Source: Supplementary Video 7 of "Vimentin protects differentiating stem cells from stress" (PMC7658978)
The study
The authors compare wild-type and vimentin-knockout mouse embryonic stem cells, pluripotent or differentiating in retinoic acid, and image vimentin and misfolded proteins in live cells to ask what vimentin does under protein-folding stress.

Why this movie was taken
It follows vimentin together with a model aggregation-prone protein in a stressed live cell. Cells are wild type for vimentin and lentivirally express an RFP-tagged anti-vimentin chromobody (red, reports vimentin) and synphilin-GFP (green, aggregation-prone protein); yellow is red-green overlap. Arsenite (150 µM) was added before imaging began. The legend does not name the cell type; a matching figure panel uses retinoic acid-differentiated mouse embryonic stem cells. Single two-colour panel, no nuclear marker listed. Frames are stated to be 10 min apart; no clock or scale bar is visible in the two frames checked. The identification rests on file number and caption; the similar VHL-GFP movie cannot be excluded from the images alone.

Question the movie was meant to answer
During arsenite stress, how are vimentin and synphilin distributed in the cell over time, and how do their distributions relate?

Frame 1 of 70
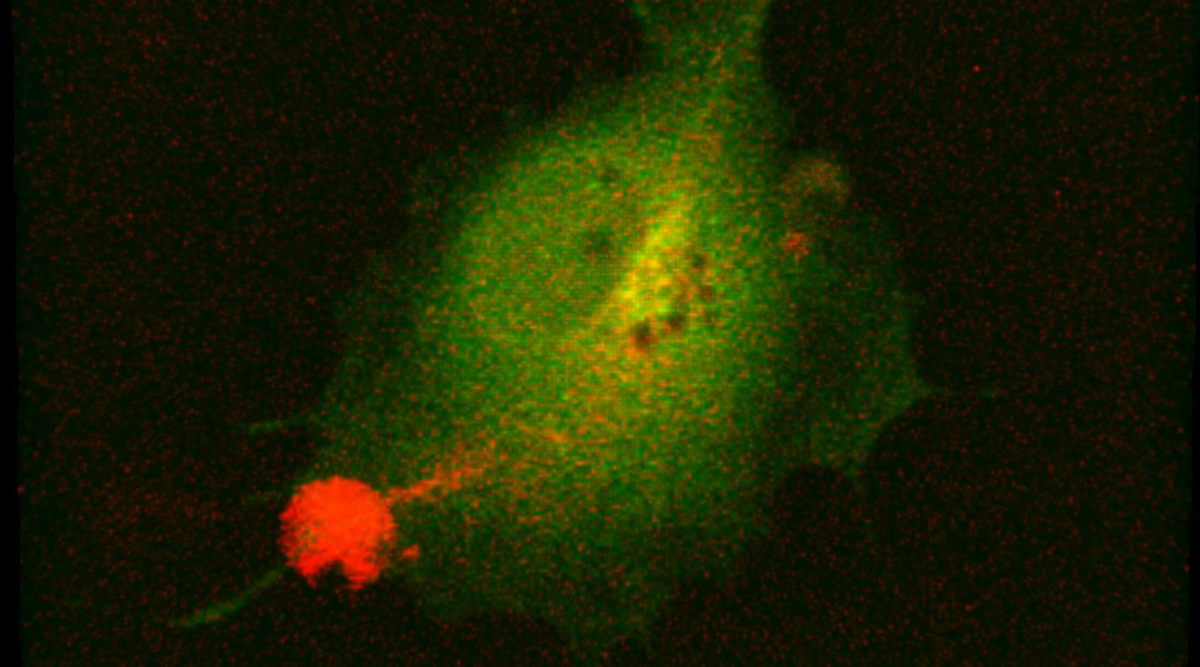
Arsenite attacks protein thiols and disturbs folding, so this cell is starting to handle a growing load of damaged protein. Vimentin normally assembles into flexible filaments that often cage the nucleus and extend outward along microtubules. In other cells, misfolded proteins can be carried by dynein toward the centrosome and gathered into an aggresome enclosed by vimentin. Synphilin-GFP, which aggregates readily, tests whether that happens here, while the chromobody reports vimentin by binding it, although unbound chromobody adds a diffuse background.

At this point synphilin is still mostly soluble: it fills the spread cell body, thin margins and fine processes without compact foci. The smooth oval region with two dark spots is probably the nucleus and its nucleoli, though no nuclear marker confirms this. Along one side of it, vimentin and synphilin are both enriched in an elongated patch, beside small round compartments that exclude synphilin and are probably vacuoles or lipid droplets. This could be an early juxtanuclear collecting site, or simply thicker cytoplasm. A vimentin-rich strand runs from the cell body to an intensely chromobody-positive sphere at the edge, where little synphilin is evident. The sphere may be collapsed vimentin, aggregated chromobody or an attached cell fragment; its saturated signal could hide weak synphilin.

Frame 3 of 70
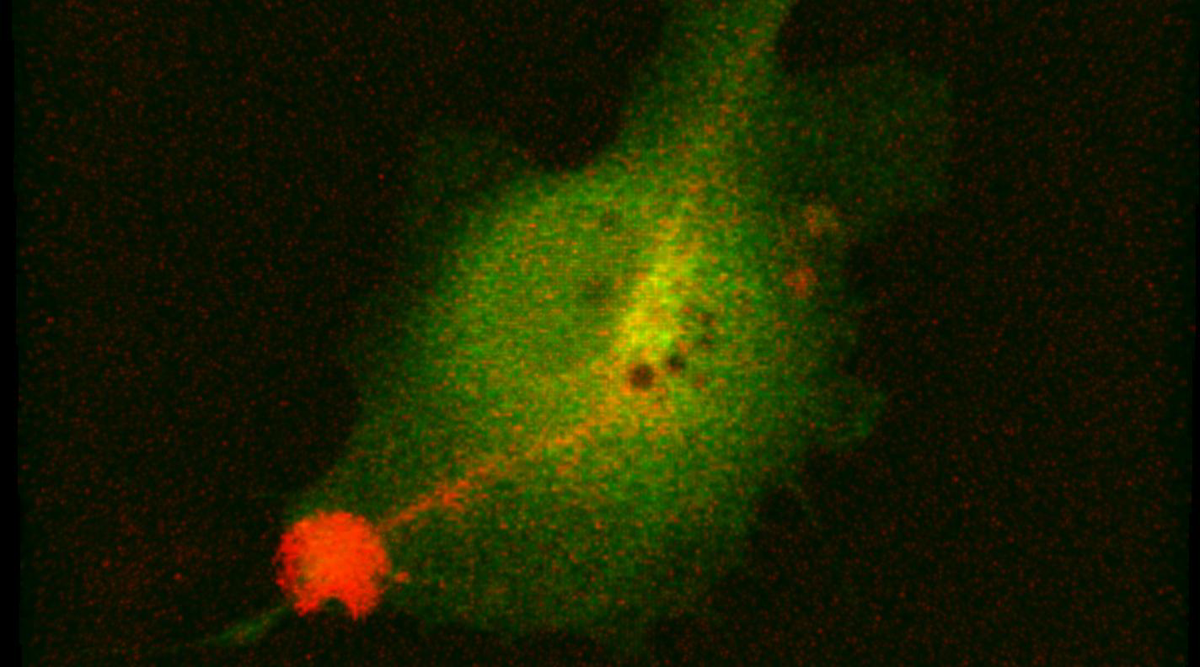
The cell is still actively moving its edges 20 minutes on, so arsenite has not yet shut down its actin machinery or energy supply. The thin lamella beside the vacuole-like compartments pulls back, while new sheets spread on either side of the broad process. One of these begins as a curved rim, then broadens, as expected for actin-driven protrusion.

Vimentin now forms a more continuous, straighter strand from the peripheral sphere almost to the juxtanuclear patch. Filaments may be bundling or being pulled taut as the cell reshapes, although a strand tilting into focus would look similar. This continuity makes a loose, unattached fragment less likely, but does not show which way material moves, if at all.

Synphilin remains largely diffuse, without discrete foci. Its overlap with vimentin beside the nucleus persists without clear growth, so the patch may be pre-existing organization or thicker cytoplasm rather than a forming aggresome.

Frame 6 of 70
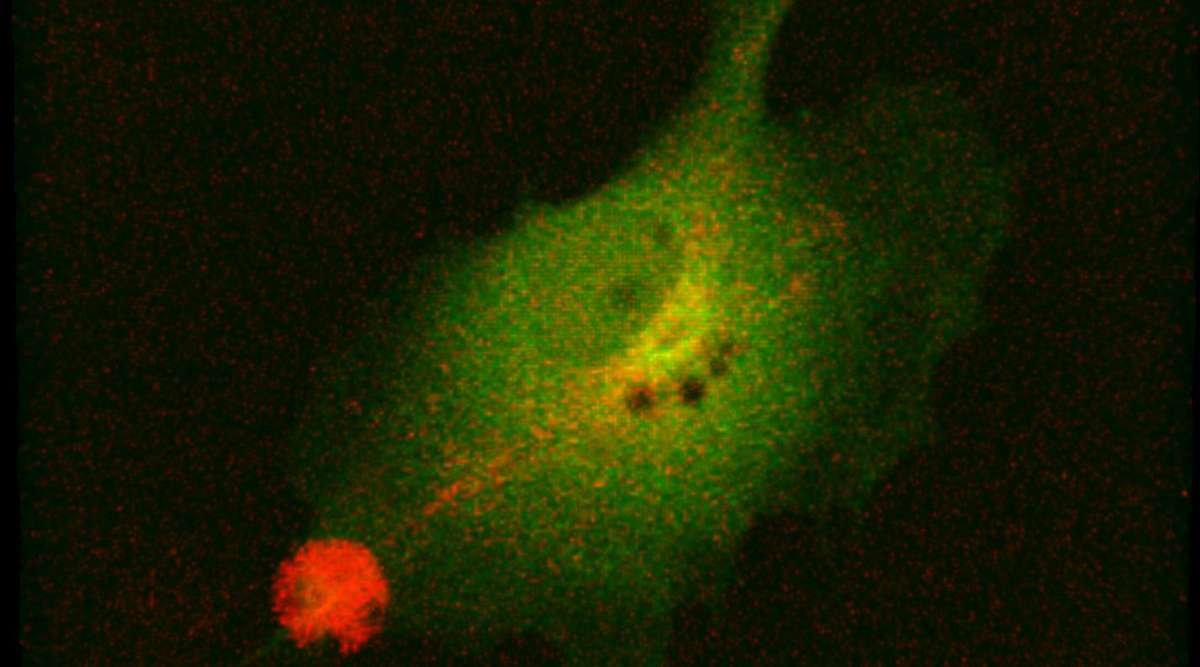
Between 20 and 50 minutes, the cell loosens its vimentin link to the periphery while vimentin stays concentrated beside the nucleus. The strand first frays near the sphere, then loses its outer end, leaving a gap and a short, fainter, splayed segment. Its filaments may be unbundling, disassembling or being drawn inward, though part of the strand could also have left the focal plane. The continuity seen at 20 minutes was therefore transient, and the sphere shows no sign of emptying into the cell.

The juxtanuclear zone of vimentin and synphilin now curves around the probable nucleus, as a partial vimentin cage would. Synphilin there remains hazy, without a compact inclusion, so enrichment still does not establish an aggresome.

Meanwhile, the cell rapidly spreads a broad, thin lamella on the vacuole-like side and narrows its opposite process. This reshaping shows that actin remodelling continues under arsenite and could itself rearrange the vimentin network.

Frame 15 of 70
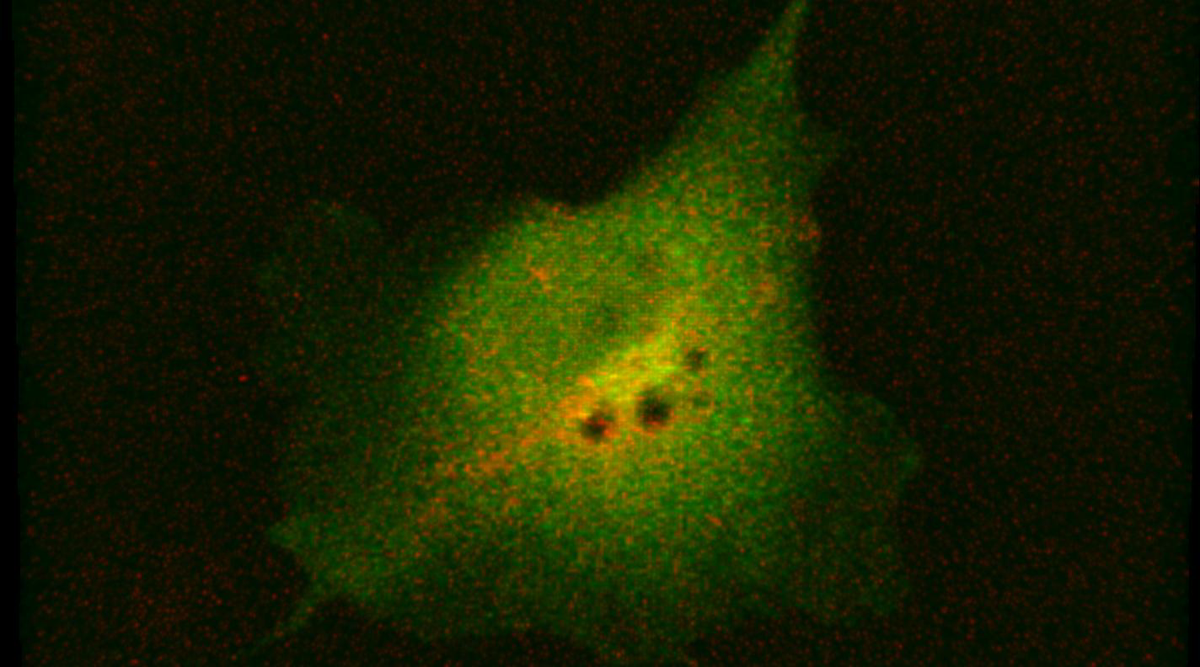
Between 50 and 130 minutes (counting an image shown twice only once), vimentin stays concentrated beside the nucleus and its strand persists without the sphere. The sphere dims at 60 minutes and is gone by 70, with no matching rise in vimentin signal inside the cell, and at 70 minutes the strand reaches outward again. This makes an attached fragment or debris that detached more likely than I suggested at 20 minutes, and the earlier gap was not lasting disassembly. By 130 minutes the strand is short and diffuse, perhaps because its filaments splayed, were drawn inward or left focus.

Synphilin remains soluble through most of the cytoplasm. Its juxtanuclear overlap with vimentin endures but has not condensed into a distinct inclusion. The two largest neighbouring compartments become about a fifth wider by 80 minutes, possibly by swelling or fusion though focus may contribute, and vimentin signal borders them.

The cell still repeatedly withdraws and re-extends lamellae. By 130 minutes it has spread a thin sheet on the side opposite the compartments and tapered its long process, so motility survives over two hours of arsenite.

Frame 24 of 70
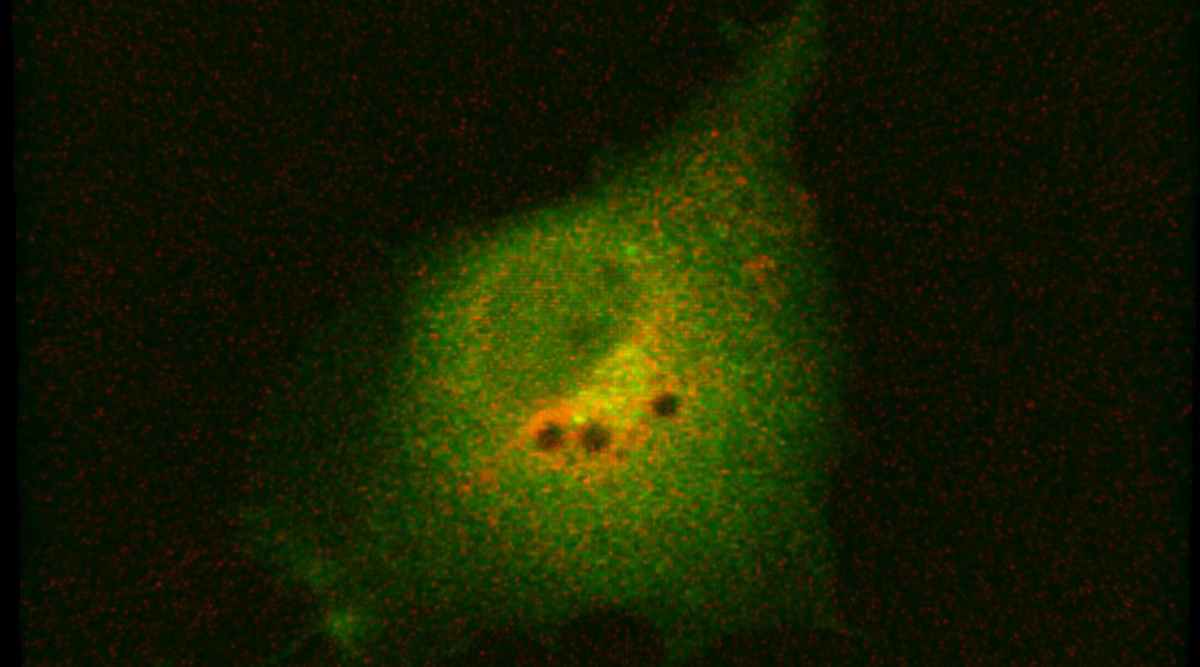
Between 130 and 210 minutes, the cell draws its visible vimentin toward the nucleus. The diffuse outward strand is lost from about 180 minutes, while vimentin gathers around the vacuole-like compartments, most clearly as a crescent on the outermost one. Filaments probably retracted or rebundled there, although loss of focus could also remove the strand. By 210 minutes the juxtanuclear vimentin stands about 3.5 times above the cell-body level, up from about 3. Two compartments move closer together without further enlargement, so their earlier widening has paused.

Synphilin now forms its first lasting foci. From about 180 minutes one sits between the paired compartments at the edge of the vimentin-rich wedge, and another sits at the nuclear edge, outside it. Both recur in successive images and brighten, so they are probably small aggregates; fainter spots flicker within the hazy wedge. Aggregation therefore begins at more than one place and at about the time vimentin starts to concentrate further. Most synphilin is still diffuse, and this does not amount to an aggresome.

A broad lamella spreads on the nuclear side by 150–170 minutes, then withdraws by 180, leaving a fine process that is probably a retraction fibre. Concave edges at 210 minutes suggest contraction between adhesions, so actin-based motility persists.

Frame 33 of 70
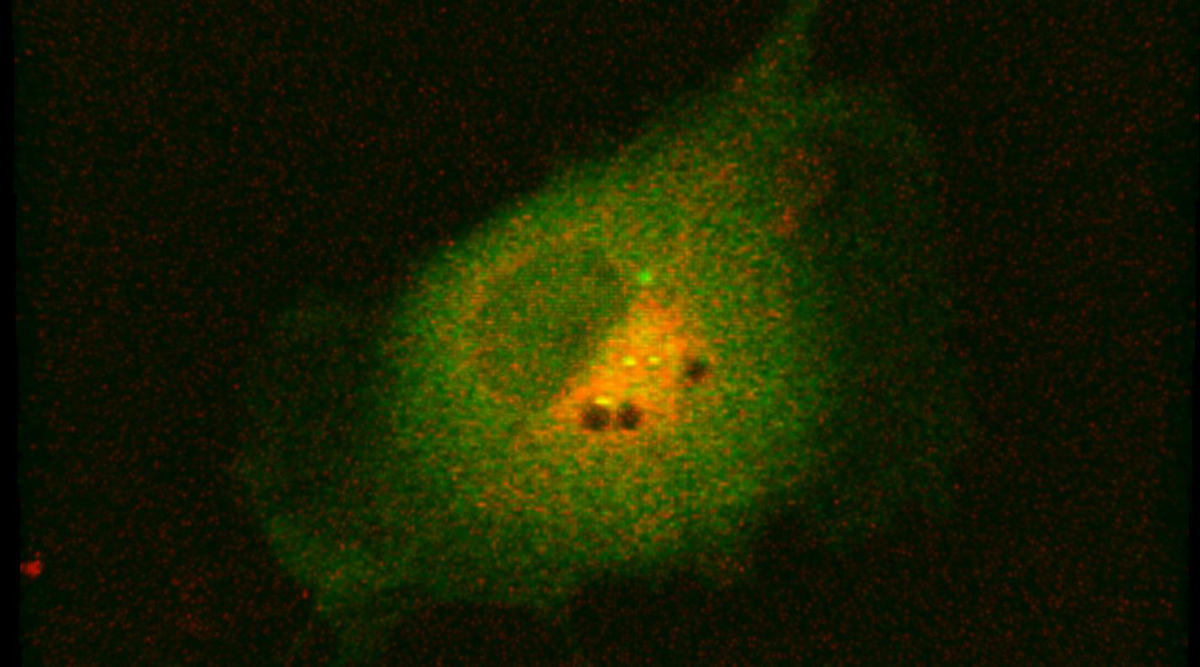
Between 210 and 300 minutes, the cell gathers vimentin into a compact juxtanuclear mass and adds synphilin foci within it. Vimentin fills the wedge and rises to about four times the cell-body level, while synphilin's haze there stays nearly level, so vimentin increasingly outweighs it. The compartments sit close against this mass, and the adjoining nuclear side looks flattened, perhaps because the filaments press on it.

The synphilin focus between the paired compartments persists and brightens. From about 250 minutes smaller foci recur deeper in the vimentin mass, and two of these join it to make three distinct inner foci by 300. The spot at the nuclear edge also brightens; it lies just outside the densest vimentin, so aggregation is not confined to that zone. The inner foci may have formed there or been carried in along microtubules; no inward transport is resolved. Most synphilin remains diffuse, so this resembles an early collecting site, not a mature aggresome.

A faint vimentin ring near the base of the long process, present on and off since the start, is clearer around 260–270 minutes and probably surrounds a vesicle. Lamellae still spread and withdraw, so the vimentin gathering is not simply whole-cell collapse.

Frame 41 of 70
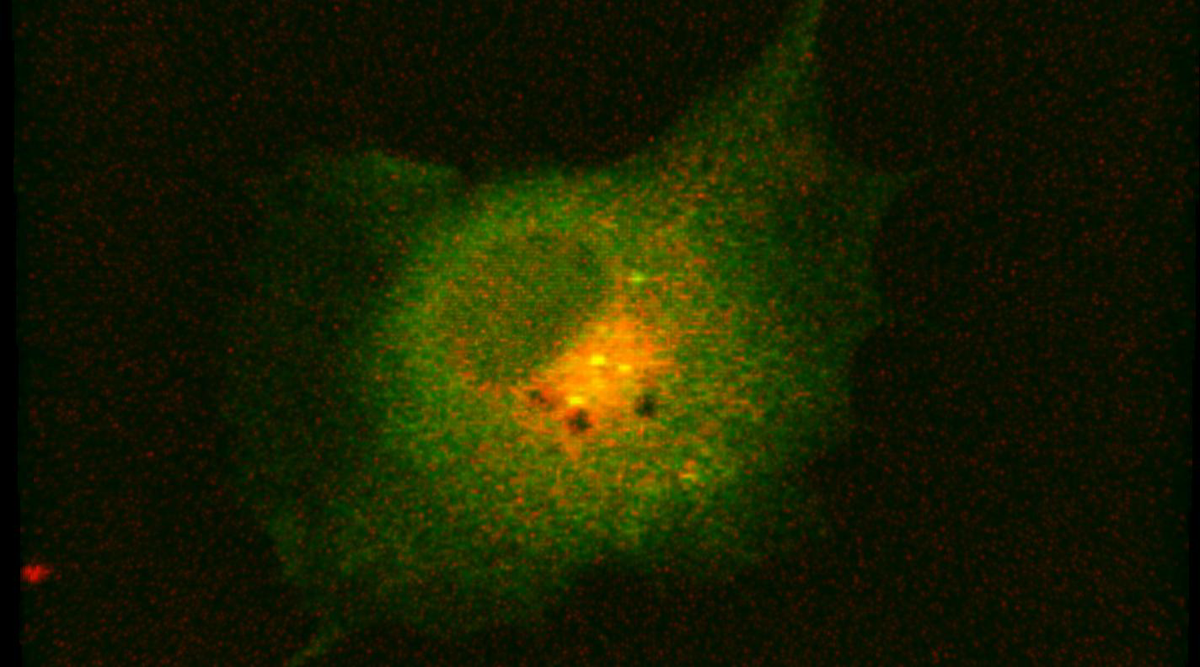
Between 300 and 370 minutes, the cell holds its synphilin foci within a denser juxtanuclear vimentin mass. The three inner foci persist, and one brightens modestly. They keep nearly the same triangular arrangement while shifting together with the mass, as expected if the vimentin meshwork or associated organelles restrain them. They do not merge, and no new foci are seen arriving, so any growth probably comes from locally captured soluble synphilin, although better focus could also brighten them.

The nuclear-edge focus remains outside the densest vimentin and shifts less than the inner group. It may be anchored separately, so proximity to vimentin has not drawn it into the mass. Most synphilin is still diffuse, and a single consolidated aggresome has not formed.

The paired compartments separate, and vimentin-rich material borders the one nearest the nucleus as it becomes indistinct, perhaps by leaving focus. Lamellae continue to spread and withdraw within tens of minutes, so the cell remains motile while its vimentin stays gathered.

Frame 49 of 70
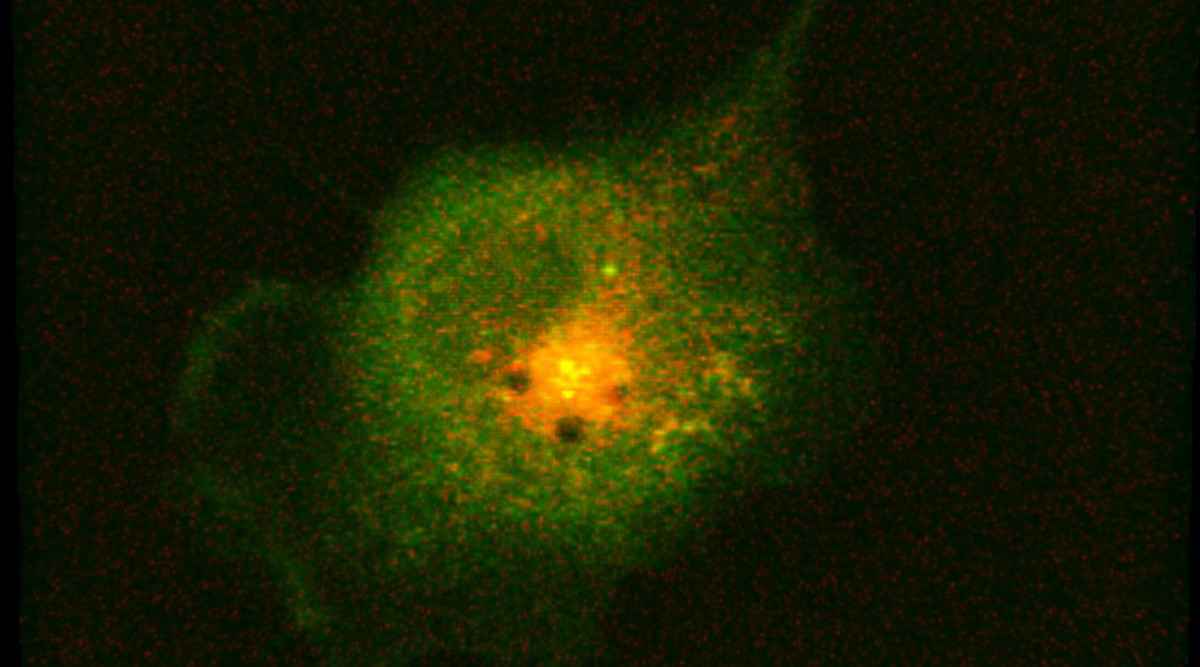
Between 370 and 450 minutes, the cell consolidates its collecting site: the vimentin mass rounds up and the inner synphilin foci draw together within it. The two foci farther from the paired compartments come into near-contact by about 410 minutes, and the compartment-side focus closes roughly 40% of its distance to them until all form a tight cluster near the mass's centre. This revises my picture of a fixed triangle, since the meshwork permits slow convergence. Contraction of the vimentin cage or dynein pulling toward the centrosome could do this, but neither is marked. Separate bright points remain, so clustering is clearer than fusion. Several compartments now border the mass.

The nuclear-edge focus brightens but stays outside, so capture remains selective or incomplete.

From about 410–420 minutes, short strands carrying both vimentin and synphilin appear in the cytoplasm beyond the compartments. They may be filament bundles with attached aggregates, although no transport to the central cluster is resolved. Much synphilin remains diffuse, and a newly rimmed lamella by 450 minutes shows continuing motility.

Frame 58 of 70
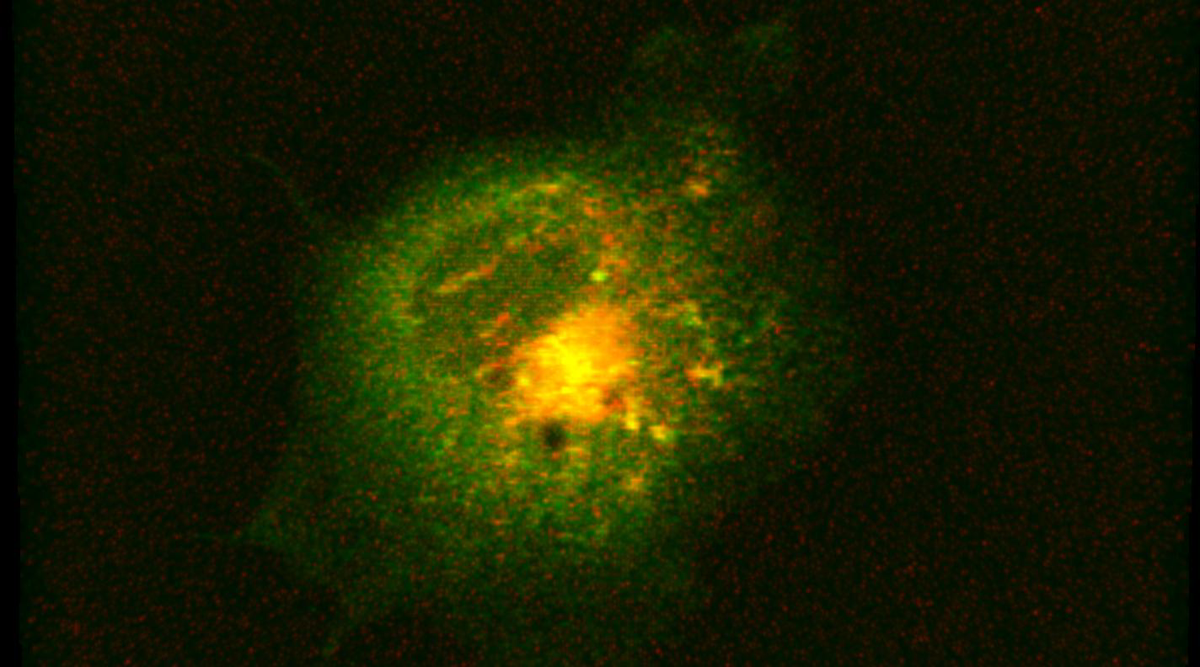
Between 450 and 530 minutes, the cell builds its collecting site into a larger, more continuous synphilin deposit. Synphilin enrichment spreads from the tight central cluster through much of a vimentin mass that itself changes little in extent, so its strongly enriched area more than doubles, and the inner foci are no longer separable. They may have fused, or captured soluble synphilin may have filled the gaps; thickening or near-saturated signal could also hide separate foci. This now looks more like an aggresome, although the centrosome is unmarked and much synphilin remains diffuse.

The peripheral strands shorten and brighten into compact deposits carrying both proteins, with some lying closer to the mass by 520–530 minutes. This fits inward gathering, but local condensation is equally possible. The nuclear-edge focus remains separate as the synphilin deposit expands toward it.

A line carrying both proteins appears faintly across the probable nucleus at about 460 minutes, is distinct by 480 and persists, perhaps a filament bundle in a nuclear-envelope groove. Meanwhile, the cell repeatedly withdraws and re-extends its broad lamella, leaving fine retraction fibres, and replaces its long process with lobed protrusions.

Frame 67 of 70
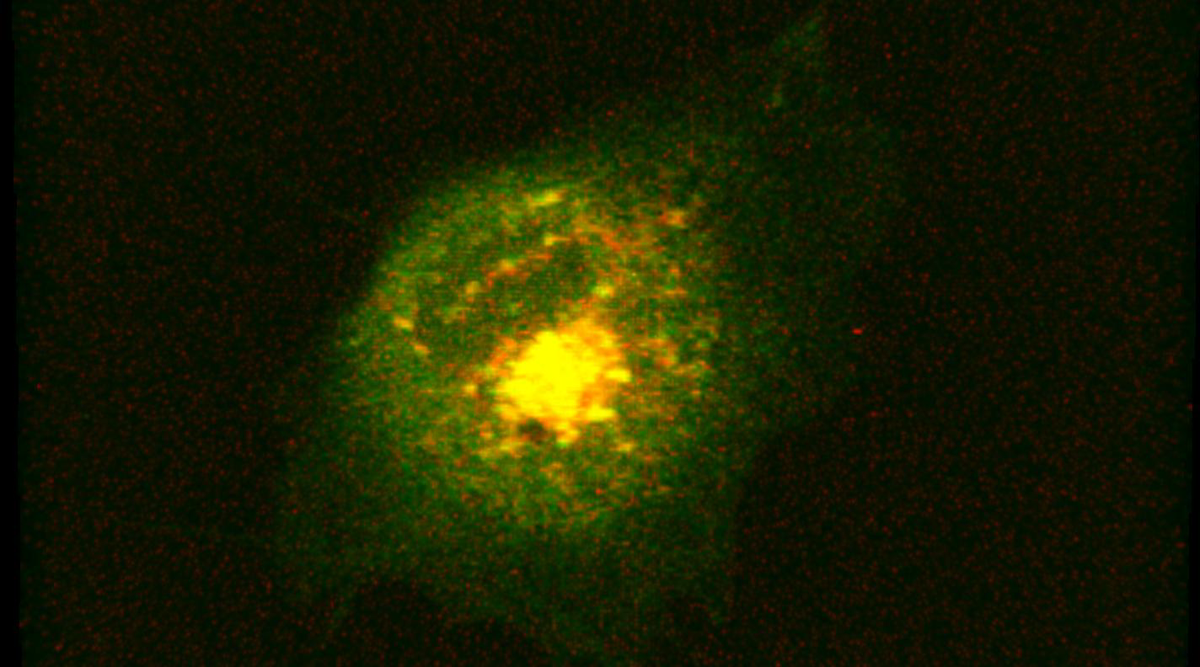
Between 530 and 610 minutes, the cell draws outlying deposits into its juxtanuclear collecting site. A deposit carrying both proteins, lying beyond the mass, steadily closes the gap and abuts its margin by about 600 minutes; another below it reaches the edge sooner. This favours inward gathering over the purely local condensation I left open at 530 minutes. Such slow travel, far below the speed of a single dynein run, suggests that dynein pulls against a resisting vimentin meshwork, or that the meshwork itself contracts.

Synphilin becomes strongly enriched through the mass, leaving a patchy vimentin-rich fringe, as expected for an aggresome in a vimentin cage, although saturation hides the core. Growing deposit fills in around one small compartment.

Capture remains incomplete. The nuclear-edge focus stays distinct, although a thin vimentin strand from the mass reaches it from about 580 minutes. A small synphilin spot with little vimentin lies over the probable nucleus from about 540–550 minutes and recurs; its depth is unknown. The line across the nucleus breaks into beads, and small deposits brighten on its far side. Synphilin remains diffuse in lamellae, which still withdraw and respread, so the cell stays motile.

